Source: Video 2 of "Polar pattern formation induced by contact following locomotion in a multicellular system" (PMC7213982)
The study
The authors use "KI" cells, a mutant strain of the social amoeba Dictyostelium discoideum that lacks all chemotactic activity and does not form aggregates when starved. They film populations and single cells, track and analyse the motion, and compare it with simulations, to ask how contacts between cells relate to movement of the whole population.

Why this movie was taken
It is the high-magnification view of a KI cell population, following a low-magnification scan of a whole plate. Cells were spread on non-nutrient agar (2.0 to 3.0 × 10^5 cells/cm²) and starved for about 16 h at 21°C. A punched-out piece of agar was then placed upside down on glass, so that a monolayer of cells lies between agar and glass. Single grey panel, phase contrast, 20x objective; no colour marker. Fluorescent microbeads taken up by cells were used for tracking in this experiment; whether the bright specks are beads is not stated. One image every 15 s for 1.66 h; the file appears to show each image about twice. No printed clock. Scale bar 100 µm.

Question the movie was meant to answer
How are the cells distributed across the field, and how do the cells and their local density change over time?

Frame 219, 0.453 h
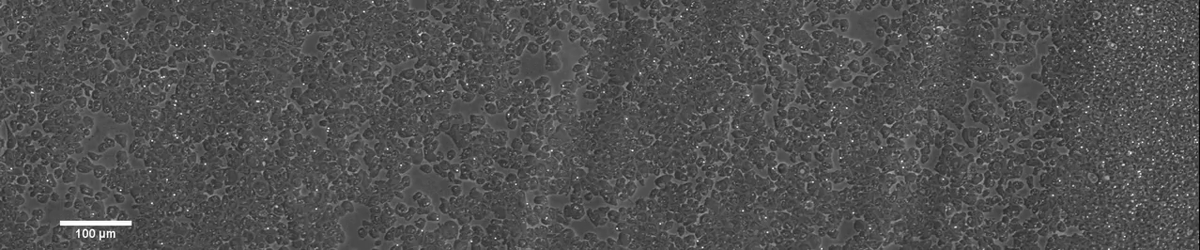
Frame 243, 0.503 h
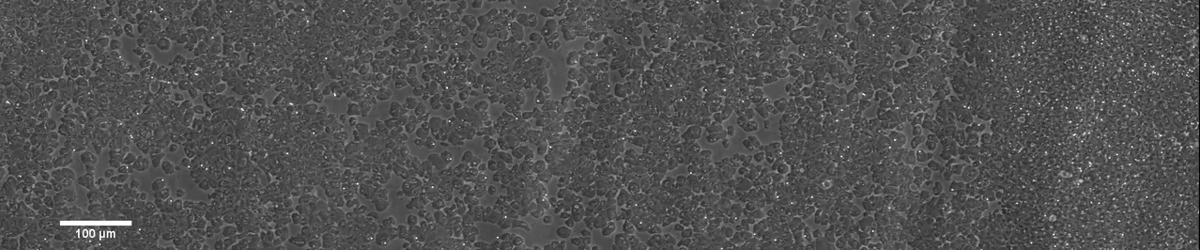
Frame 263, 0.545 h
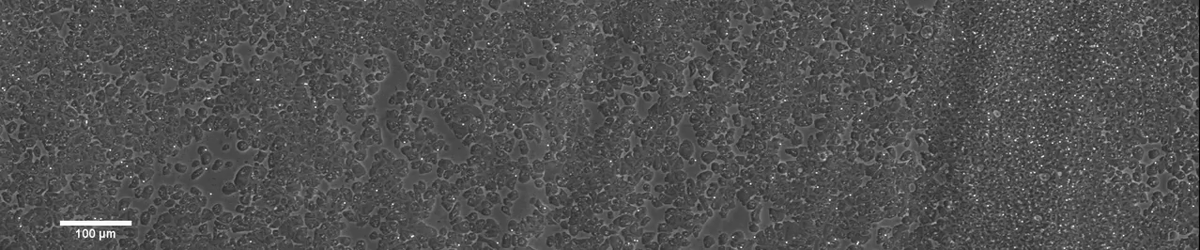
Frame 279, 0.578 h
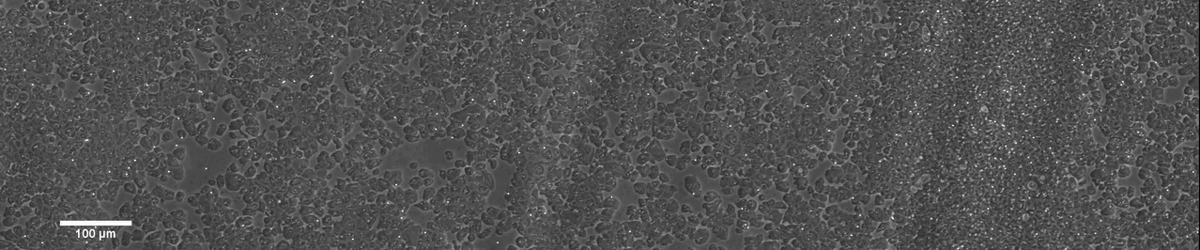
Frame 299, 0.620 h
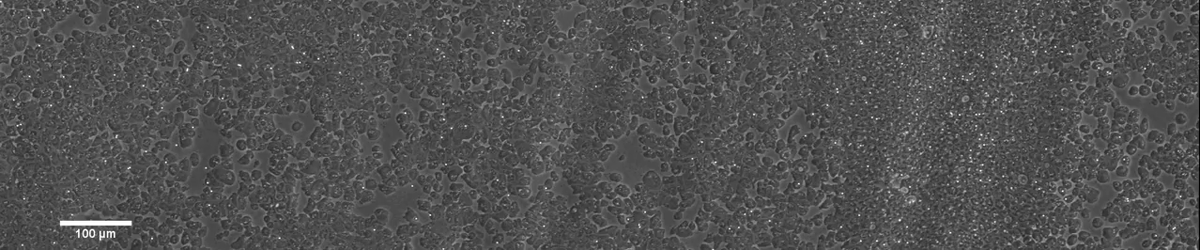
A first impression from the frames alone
The band outruns its own members, so it is a travelling state that cells pass through. The front and ragged rear both travel at about 31 µm/min while most refractile specks inside stream the same way at only about 20 µm/min. Members must therefore slip back, with loose cells joining at the front and packed cells leaving at the rear, yet the form crosses about 1.65 mm without chemotaxis. If cell number is conserved, these two speeds alone predict roughly 2.5-fold packing. Seen: both speeds and the two edges. Established: earlier work on KI cells reported turnover in similar structures. Inference: specks report cell motion, and contact-guided alignment is the driver.

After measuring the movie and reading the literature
Amoeba band outruns the cells inside it
A dense stripe of crawling amoebae crosses the field about one and a half times faster than the material in it, so cells must join at its front and drop out at its back, as the authors and an earlier paper already reported.

Two tests could not be completed: I followed no cell from entry to exit, and I could not count cells well enough to check the density prediction. What remains is firm. The stripe moves faster than its contents, and the source paper already says so.

Starved KI cells, which cannot chemotax, form a packed band that crosses the field from right to left. Its front travels at 32.2 µm/min and its ragged rear at 33.2, so it keeps a width near 350 µm. Ahead there is almost no net drift. Inside, cell texture streams with the band at about 20 µm/min at the front, 22.8 three minutes later, and about 13 as gaps reopen. Images two or three steps apart give 24-25 and no match at the front's speed. Of 85 single specks followed inside the band for at least eight images, 84 were slower than the front and all moved with it. Starting the search at the front's own speed still gave 54 of 54 slower, though the exact speed shifts with the starting guess.

In Video 3, sampled faster, the front moves at 30.6 µm/min and the cells inside at 18-22; the rear could not be fitted. The tgrB1-null population makes no band, and 0.1% of its windows drift faster than 10 µm/min, against 21% here.

Cells must therefore enter at the front and leave behind. The paper reports this directly: all ten bands outrun their cells, two displayed tracks from this recording enter and leave, and a drawing shows cells moving from front to rear relative to the band. In 2013, labelled KI-5 cells were taken in and dropped in nearly equal numbers in three structures. Contact following as the driver is the authors' inference, untested in this movie; their model also makes bands with strong alignment.

The reader's extra idea is the density prediction. Its own speeds give 2.8, not 2.5; my profile gives 2.7 on average and 3.35 at the core. Published bead counts rise about 2- to 2.5-fold by eye, and my speck counts 1.7- or 3.6-fold depending on threshold. Two results sit badly with my profile: my calculated residence of 28 min exceeds the published 18.7, and in Video 3 granule density stays high at the rear after flow has slowed.

Verdict: real, turnover well supported, already published in this paper.

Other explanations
(1) Cohesive raft with fixed members. For: constant width. Against: 84 of 85 specks slower than the front, no correlation at the front's speed at lags 2-3, published tracks leave the band. About 1%.
(2) Sampling alias at 15 s. For: a step is about 4 px, and tracked speed shifts with the starting guess. Against: lags 1-3 agree on 22-25 µm/min and faster-sampled Video 3 gives 18-22. About 1%.
(3) Optical wave, focus wave or stage drift. For: a dark rim and bright crest travel with the band. Against: gaps close, cells stream, background still in x, beads rise in Fig 3a. About 1%.
(4) Specks are granules and do not report cell speed. For: they look like intracellular granules in Video 3. Against: the paper's bead-tracked cell speed, 0.38 µm/s (22.8 µm/min), equals my core speed, though that is total speed and its x-component for these tracks is 16.8. About 3%.
(5) General alignment rather than tail-following drives the band. For: the authors' model also makes bands by alignment. Against: internal stripes and the tgrB1 mutant. About 25%; turnover is unaffected.

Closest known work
Nearest: PMC7213982 (source, opened): same recording, same comparison, same conclusion. Left as new: only the numerical density check, which I could not complete, and the graded slowing from front to rear.
PMC3725511 (Kuwayama and Ishida 2013, opened): in 3 KI-5 structures, RFP-labelled cells taken in at the front and left behind nearly match, and removing cells ahead thins and then abolishes the structure. This is close to the labelled-cell test the first reader proposed. It differs in speed (about 20 µm/min) and does not compare band with member speed in the passages read.
PMC13710842 (2026 KI-cell spirals, passages only): bands at 0.363 µm/s under continuous cell supply; different geometry.
PMC7519010 (search abstract only, not opened): travelling bands in a self-propelled particle model.

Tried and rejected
Speck density as cell density: 1.7 to 3.6 with threshold. Granule density in Video 3: about 1.5-fold over ground behind the band but about 4-fold over the patchy ground just ahead. Hand counts in 100 µm squares: band cells too crowded to outline. Video 3 rear fit: 49.8 µm/min with 39-frame scatter, which disagrees with a constant-width band but is too loose to use. Lags 4 and 6: noise level, lag 4 peaking near zero. Vertical drift: ambiguous. Speck tracking through a full transit: longest track 21-34 images, speed dependent on starting guess, and a search started in the opposite direction gave no tracks.

